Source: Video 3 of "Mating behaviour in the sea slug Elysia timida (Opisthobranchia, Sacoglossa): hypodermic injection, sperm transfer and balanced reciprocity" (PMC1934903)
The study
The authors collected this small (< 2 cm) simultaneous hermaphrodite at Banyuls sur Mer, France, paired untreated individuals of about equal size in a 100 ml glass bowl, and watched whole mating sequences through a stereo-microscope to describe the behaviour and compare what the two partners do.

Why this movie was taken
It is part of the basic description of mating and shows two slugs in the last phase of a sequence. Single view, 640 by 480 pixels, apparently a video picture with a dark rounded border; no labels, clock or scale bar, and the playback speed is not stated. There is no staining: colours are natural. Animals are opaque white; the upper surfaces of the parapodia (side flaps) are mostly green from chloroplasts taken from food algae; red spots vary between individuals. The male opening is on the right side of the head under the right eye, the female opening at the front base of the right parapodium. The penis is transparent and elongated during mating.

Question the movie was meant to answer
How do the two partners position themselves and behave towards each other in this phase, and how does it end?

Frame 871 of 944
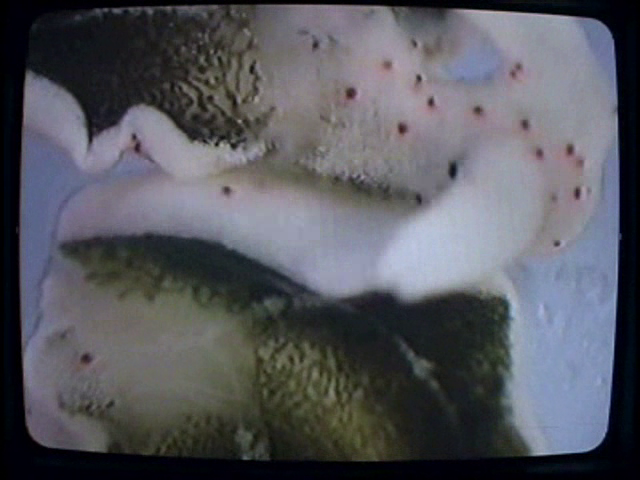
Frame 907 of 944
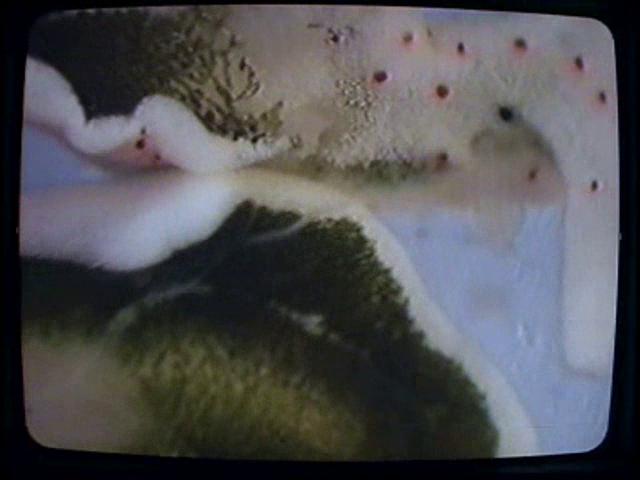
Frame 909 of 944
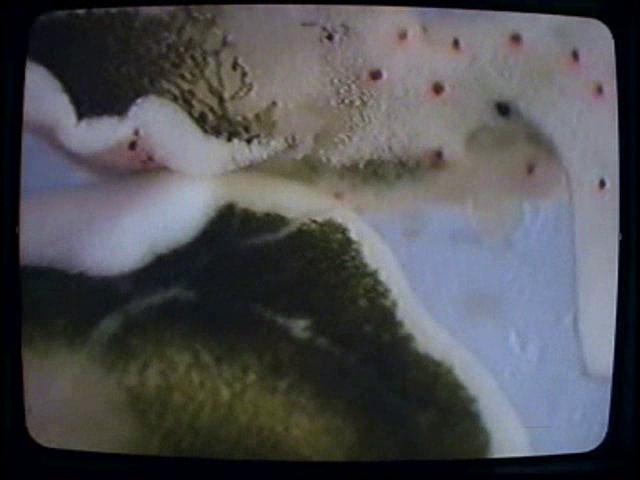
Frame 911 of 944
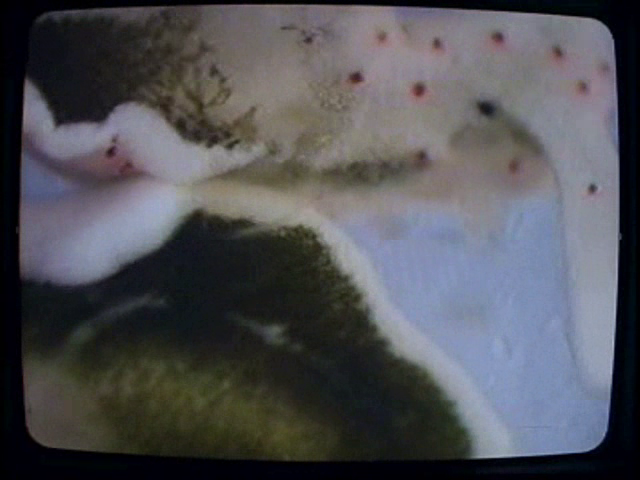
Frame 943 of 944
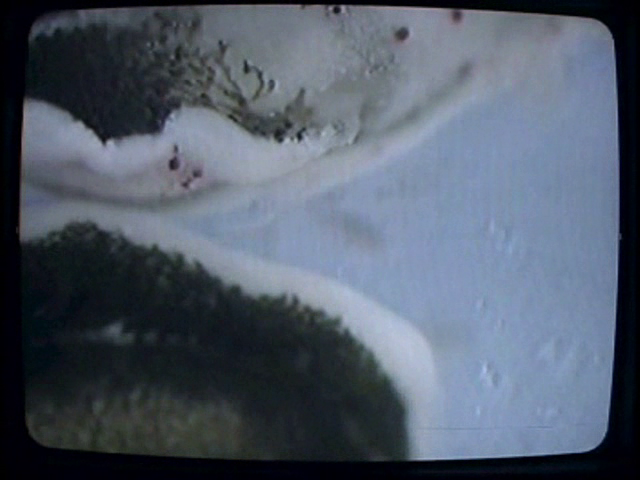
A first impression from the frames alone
Translucent lobe still projects at the male-opening site while the slugs glide apart. Seen: a translucent, blunt to tapered lobe is uncovered below the right eye, first against or over the partner's rim. It then clears the rim and travels with the head without being drawn out toward the partner. Inference: it may be a penis that left the partner before it was fully retracted, so bodily departure need not wait for retraction. A skin or foot fold is possible.

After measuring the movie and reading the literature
Flap below slug's eye while mates part
As two mating sea slugs glide apart, one shows a see-through flap below its right eye; it may well be a penis not yet fully pulled in, which the authors' text would lead one to expect, but a normal corner of the foot sits in the same place and cannot be excluded.

What cannot be tested comes first. No unmated slug is filmed, the lobe is never seen to invert, and its insertion beforehand is hidden. The penis identification is therefore an inference from one slug.

The observation itself holds. At the end of the final mating phase the nearer slug swings its right rhinophore aside and exposes a clear, blunt to tapered lobe below the right eye. It is visible from about frame 881 to 937, first over the partner's pale rim and then over open water. The eye rises about 140 px in the picture and the lobe goes with it. Averages aligned on the eye keep the outline sharp, with a border that begins over the flank. It is attached tissue.

Elysia timida has its male opening under the right eye, and the mating penis is transparent. In Video 2, two of two circling slugs carry a long process from the right of the head, broad at the root and thin at the tip, and neither carries one on the left. The lobe resembles that root. Against this, Figure 4 shows a single slug with a white pointed corner and a rounded lobe projecting at the same place, so position alone does not decide. Those corners are opaque and pointed, whereas this lobe looks clear and overlaps the flank. I put penis at about 65% and foot corner or lip at about 30%. Figure 3, which shows small pointed processes on circling slugs, is open to the same doubt.

Measurement does not show retraction. The tip stands 30-34 px beyond the body edge at 901-905, 21-27 px at 917-925 and 32-33 px at 929-933, while the reference distance grows about 30%. Only complete retraction within view is excluded.

The proposed biology, that the body can leave before the penis is put away, is ordinary here. The authors report that in 20 of 25 pairs both partners kept the penis everted throughout the complete mating sequence, and that after injections it was as a rule not fully retracted. After final transfer they say that slugs "withdrew and separated simultaneously", without saying whether the penis was out. All eight figures were opened and none settles it. What may be left is one small detail in one slug. Its interest is low.

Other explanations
1. Anterior foot corner or lip lobe, about 30%. For: such corners are drawn out at the same place in the single slug of Figure 4; pale lobes occur on the left front of a slug in Video 2; foot corners lie below the male opening in the related Plakobranchus; size is roughly comparable by eye. Against: those examples are opaque white and pointed, this one looks clear and its outline overlaps the flank, though a foot corner seen through a thin flank could look similar. 2. Mucus or semen strand, about 4%. For: thin threads lie between slugs in Videos 1 and 2. Against: firm outline moving with the eye; the paper's semen blob is white and at the female aperture. 3. Focus or video artefact, about 1%. Against: same outline over about 50 frames. Within the penis reading, retraction may already be running; a check cannot tell this from pose.

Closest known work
PMC1934903 (opened) is nearest: same species and movie. Same: penis everted through the complete sequence in 20 of 25 pairs, and not fully retracted as slugs part for circling. Left as new: at most the unstated moment of parting after final transfer, in one slug. PMC3425583 (opened at keyword passages): translucent penises everted at the right front of the head in Siphopteron; passages returned say nothing on retraction at parting. PMC7515966 (opened at keyword passages): translucent extended penis and male opening above the foot corner in Plakobranchus; Elysia aowthai has the opening next to the right eye and an unarmed chilli-shaped penis; no mating behaviour at parting.

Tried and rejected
Lobe-length tracing as a test of retraction: rejected, pose and background confound it. Linking the lobe to the translucent band at 755-791: hidden by the rhinophore at about 799-879. Partner's matching lobe: its head is out of view. Left-side comparison in the main movie: the matching spot is not well exposed. Figure 3 as proof of everted penises in separated slugs: withdrawn, because Figure 4 shows a similar white corner in a single slug. Literature searches, open-access titles and abstracts only, found no separate account of the timing of penis retraction at parting.

